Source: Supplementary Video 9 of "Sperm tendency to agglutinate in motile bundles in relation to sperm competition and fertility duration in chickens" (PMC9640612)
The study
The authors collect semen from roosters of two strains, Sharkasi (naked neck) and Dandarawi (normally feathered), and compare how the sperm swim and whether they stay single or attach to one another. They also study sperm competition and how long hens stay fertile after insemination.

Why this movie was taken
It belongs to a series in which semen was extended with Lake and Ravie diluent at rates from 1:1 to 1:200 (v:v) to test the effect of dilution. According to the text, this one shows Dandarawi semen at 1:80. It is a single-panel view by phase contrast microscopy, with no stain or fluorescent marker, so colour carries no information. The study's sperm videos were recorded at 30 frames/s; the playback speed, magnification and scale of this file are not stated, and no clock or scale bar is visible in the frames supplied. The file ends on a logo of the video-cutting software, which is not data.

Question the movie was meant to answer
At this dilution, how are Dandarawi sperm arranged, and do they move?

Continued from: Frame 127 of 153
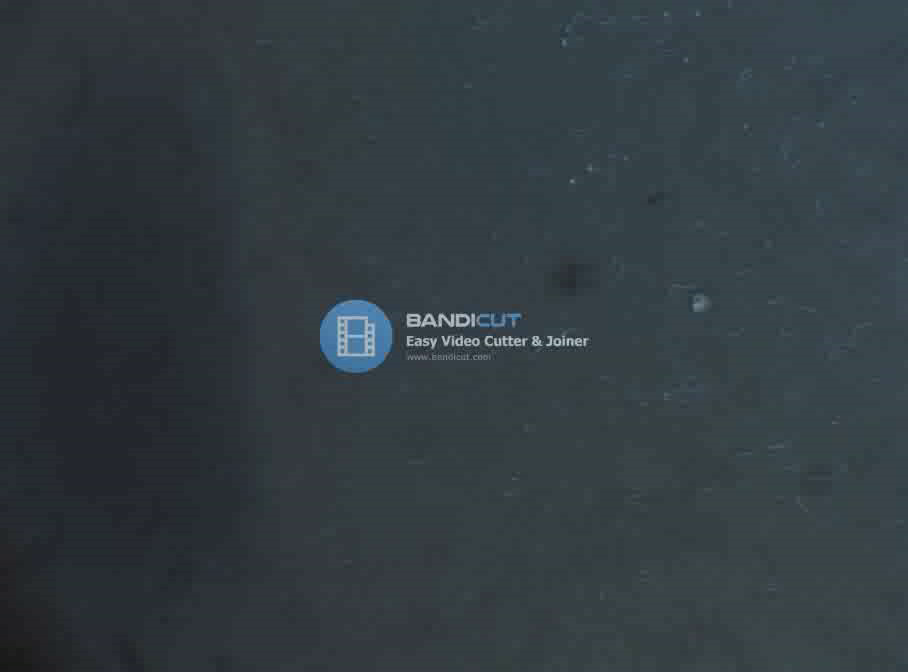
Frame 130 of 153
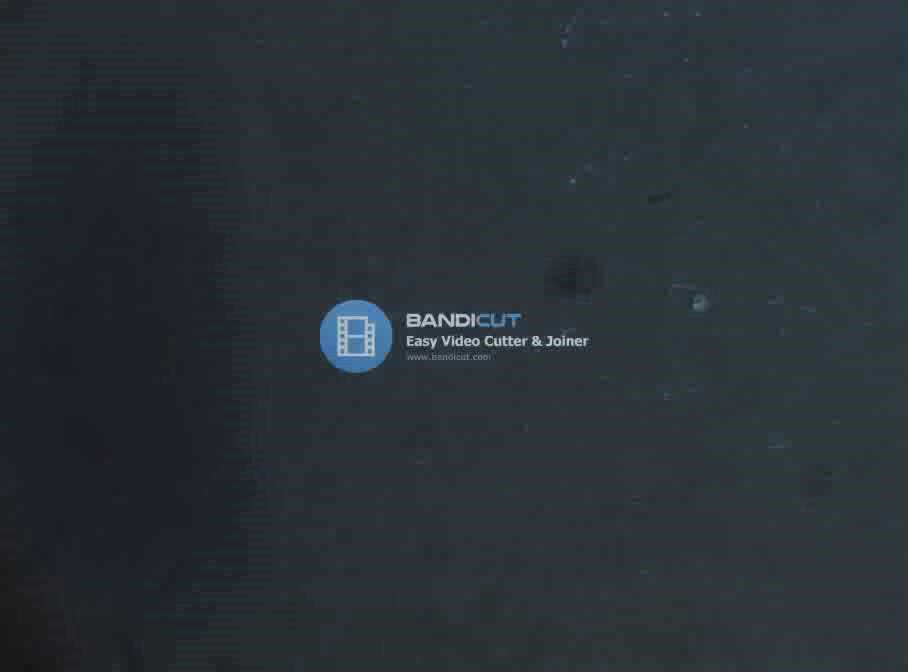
The Dandarawi sperm show no biological change over these three frames, about 0.1 s at the recording rate. The round body, the streak left of the bent sperm beside it and the faint spot marking the clustered group all keep their places, while many of the remaining short threads and points on the better-lit side fade where they lie. The bent sperm's streak neither shortens steadily nor shifts, so there is no sign of that cell straightening, beating or being pulled by the round body.

The largest change is darkening in the shaded region, where no sperm can be traced, so it reflects the closing fade and not cells leaving. Flagella can no longer be followed as continuous threads, which leaves dynein activity, sticking to the glass and sperm-to-sperm adhesion untestable here.

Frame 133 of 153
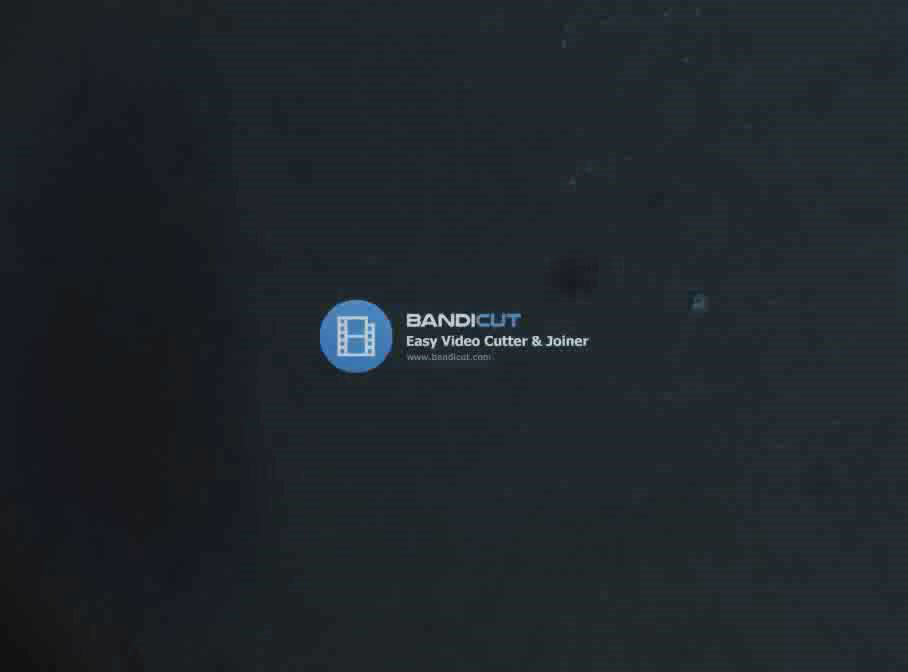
The Dandarawi sperm show no biological change over these three frames, about 0.1 s at the recording rate. The bent sperm's last streak is still present at first, then drops out beside the round body within a frame or so, and the faint spot marking the clustered group below is lost by the end. Neither moves before it goes, so the closing fade has taken them below visibility; the sperm has not swum off and the group has not come apart.

The round body stays in place, dimmer but still distinct, along with a few point-like remains of other cells. Its outlasting even the clustered sperm supports the idea that it is thicker and more refractile than they are, but does not identify it. With virtually no flagellum left to trace, the absence of movement here says nothing about dynein activity, sticking to the glass or sperm-to-sperm adhesion.

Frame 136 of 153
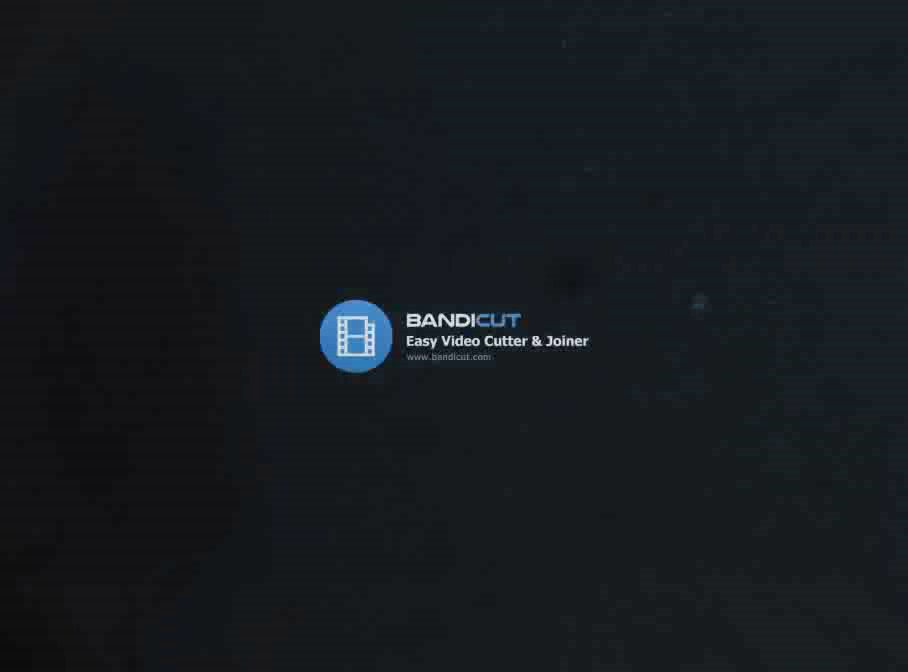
The Dandarawi sperm show no biological change over these three frames, about 0.1 s at the recording rate, and no flagellum can now be traced. The last point-like remains of cells fade where they lie, most of them gone by the end. The round body keeps its place but blurs from a distinct outline to a faint smudge; this is the closing fade and compression, not swelling, bursting or loss of its contents.

The round body is now fading as well, so its longer survival reflects only stronger contrast at the start, and the frames add nothing on what it is or why it moved earlier. Nor do they add anything on why most sperm stayed still while a few swam, or on sperm-to-sperm adhesion.

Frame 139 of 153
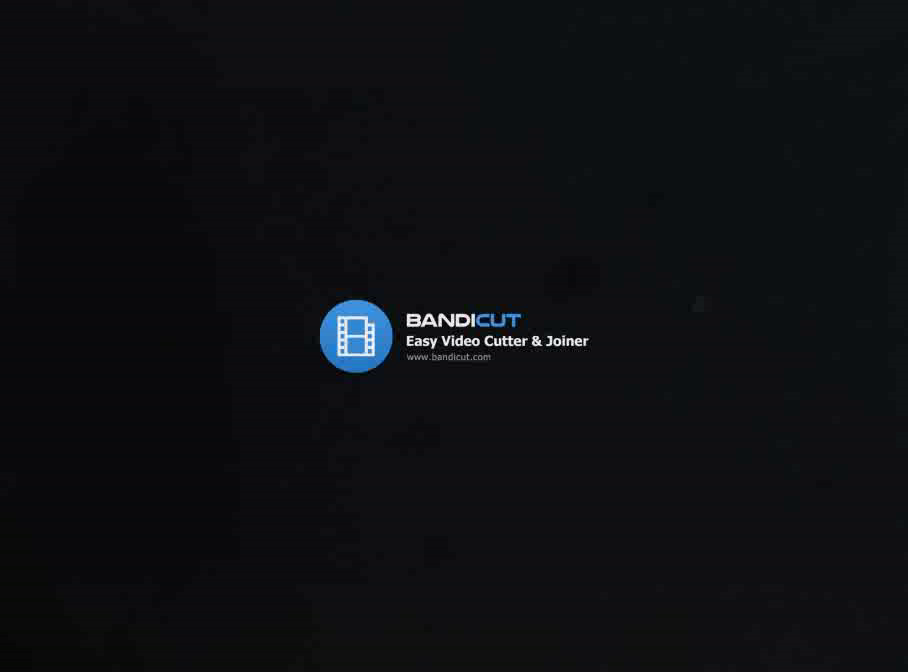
The Dandarawi sperm can no longer be observed: over these three frames, about 0.1 s at the recording rate, no head, flagellum or group can be made out, and the few point-like remains of cells fade where they lay. The round body dims in place to a barely visible trace without drifting or turning, so this is the closing fade running to near black and not the body dissolving or moving off. The faint dark blotches that now stand out below the old out-of-focus patch follow no cell seen earlier, and are probably compression remnants, not newly arrived sperm.

Nothing here tests flagellar dynein, sticking to the glass or sperm-to-sperm adhesion. The answer for 1:80 still rests on the clear frames: mostly single sperm, a few small groups, most cells not travelling, and at least three that swam.

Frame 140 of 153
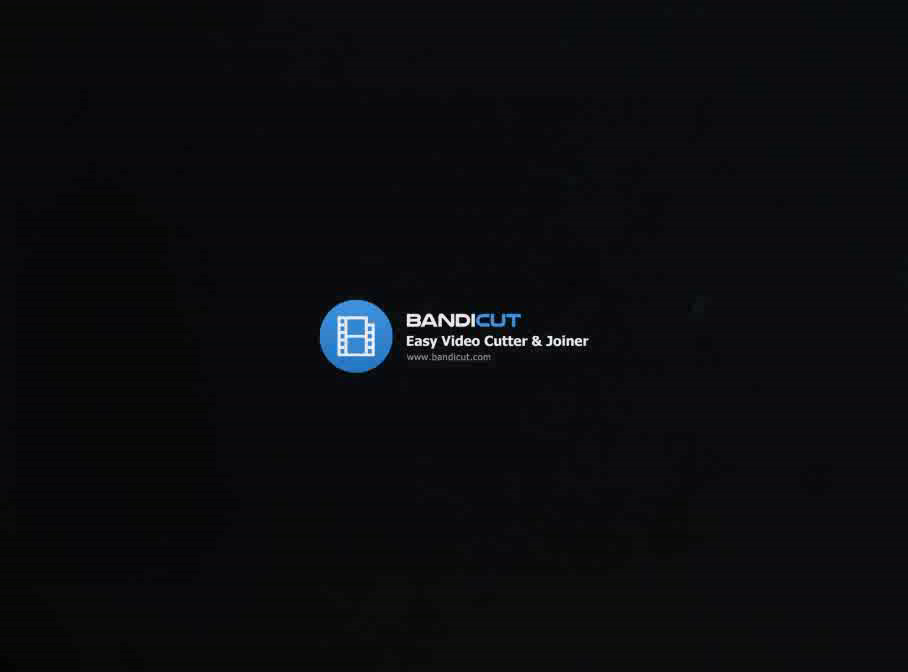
The Dandarawi sperm remain unobservable in this single step, about 0.03 s at the recording rate, with no head, flagellum or group left to follow. The round body survives only as a fainter trace in the same place, so its further loss is the closing fade and not a change in the body itself.

The dark blotches noted earlier are gone within one frame, and none of them moves away first. No sperm or cluster would vanish that fast, which supports reading them as compression remnants and not cells.

The frame adds nothing on whether dynein was active, or whether the cells were held by the glass or by one another.

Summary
Fowl sperm swim when dynein in the flagellum uses ATP to slide microtubules and send bending waves along the tail. Travel also requires a cell free of glass and neighbours. At 1:80, Dandarawi sperm start (frame 1) mostly as separate curved cells, with some Y-shaped or star-like groups and small tangles. The bright segments are probably heads with midpieces; most tails are faint.

Times assume unaltered 30 frames/s playback. From 0 to 3.4 s (frames 1–102), most sperm keep their places and curvature, but at least three swim. One leaves an anchored pair after about 0.6 s and advances at roughly one head length per second, its front sweeping from side to side. A second flickers, turns on a tight curve and then slows. A third leaves the field near the forked junction by about 2 s. At that junction, one arm separates from the fork and slides against a neighbouring sperm (frames 55–73), then swings back and bridges the two (frames 82–91). The round body, probably not a sperm, glides and turns, almost stalls between about 2.4 and 2.8 s, then moves a short way up beside a bent sperm.

From frame 103 the picture is a degraded still, and the logo fade starts at frame 114. Later losses are not biological.

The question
The movie answers partly. Arrangement is fairly clear: mostly single sperm, with a minority in small groups and no large bundle. Most groups persist for 3.4 s, but contacts at one junction change. Whether grouped cells adhere, are entangled or are stuck to glass is not shown.

Do they move? A few clearly do, and most do not travel. Supplementary Video 8, which shows the same optical blemish, rearranges far faster, so stillness here is not a limit of the recording; but its strain and dilution were not checked, so it is no test of dilution. Without a scale, speed cannot be set against the 58–68 µm/s reported for single Sharkasi sperm in a flow channel (PMC9338266). Shading hides other cells, and one field cannot show that 1:80 caused this pattern.

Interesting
1. A few sperm swim among many that stay still. The medium therefore permits dynein-driven travel, and temperature or ions alone do not explain the still majority unless cells differ in sensitivity. Most still cells lack the swimmers' rapid sweeping, so they are probably weakly active, immotile or dead, although glass may hold some. Confidence is high for the swimmers, low for the cause. Viability staining, coated slides and high-speed imaging would help.

2. A grouped cell leaves one contact and gains another in about a second (frames 55–91). Contacts may be loose crossings or a reversible adhesive hold; in Sharkasi sperm, an adhesive coat binds bundles and lets them stick to surfaces (PMC9338266). Confidence is high for the change, low for its basis. Gentle flow, non-stick chambers and lectin staining could separate these.

3. The round body moves unevenly and turns while neighbouring sperm stay put, without the swimmers' flicker. It could be an immature germ cell, blood cell or debris, carried by local flow, briefly stuck or pushed by an unseen tail. Confidence is high for the movement, low for identity and cause. DNA staining and tracer beads could test these options.

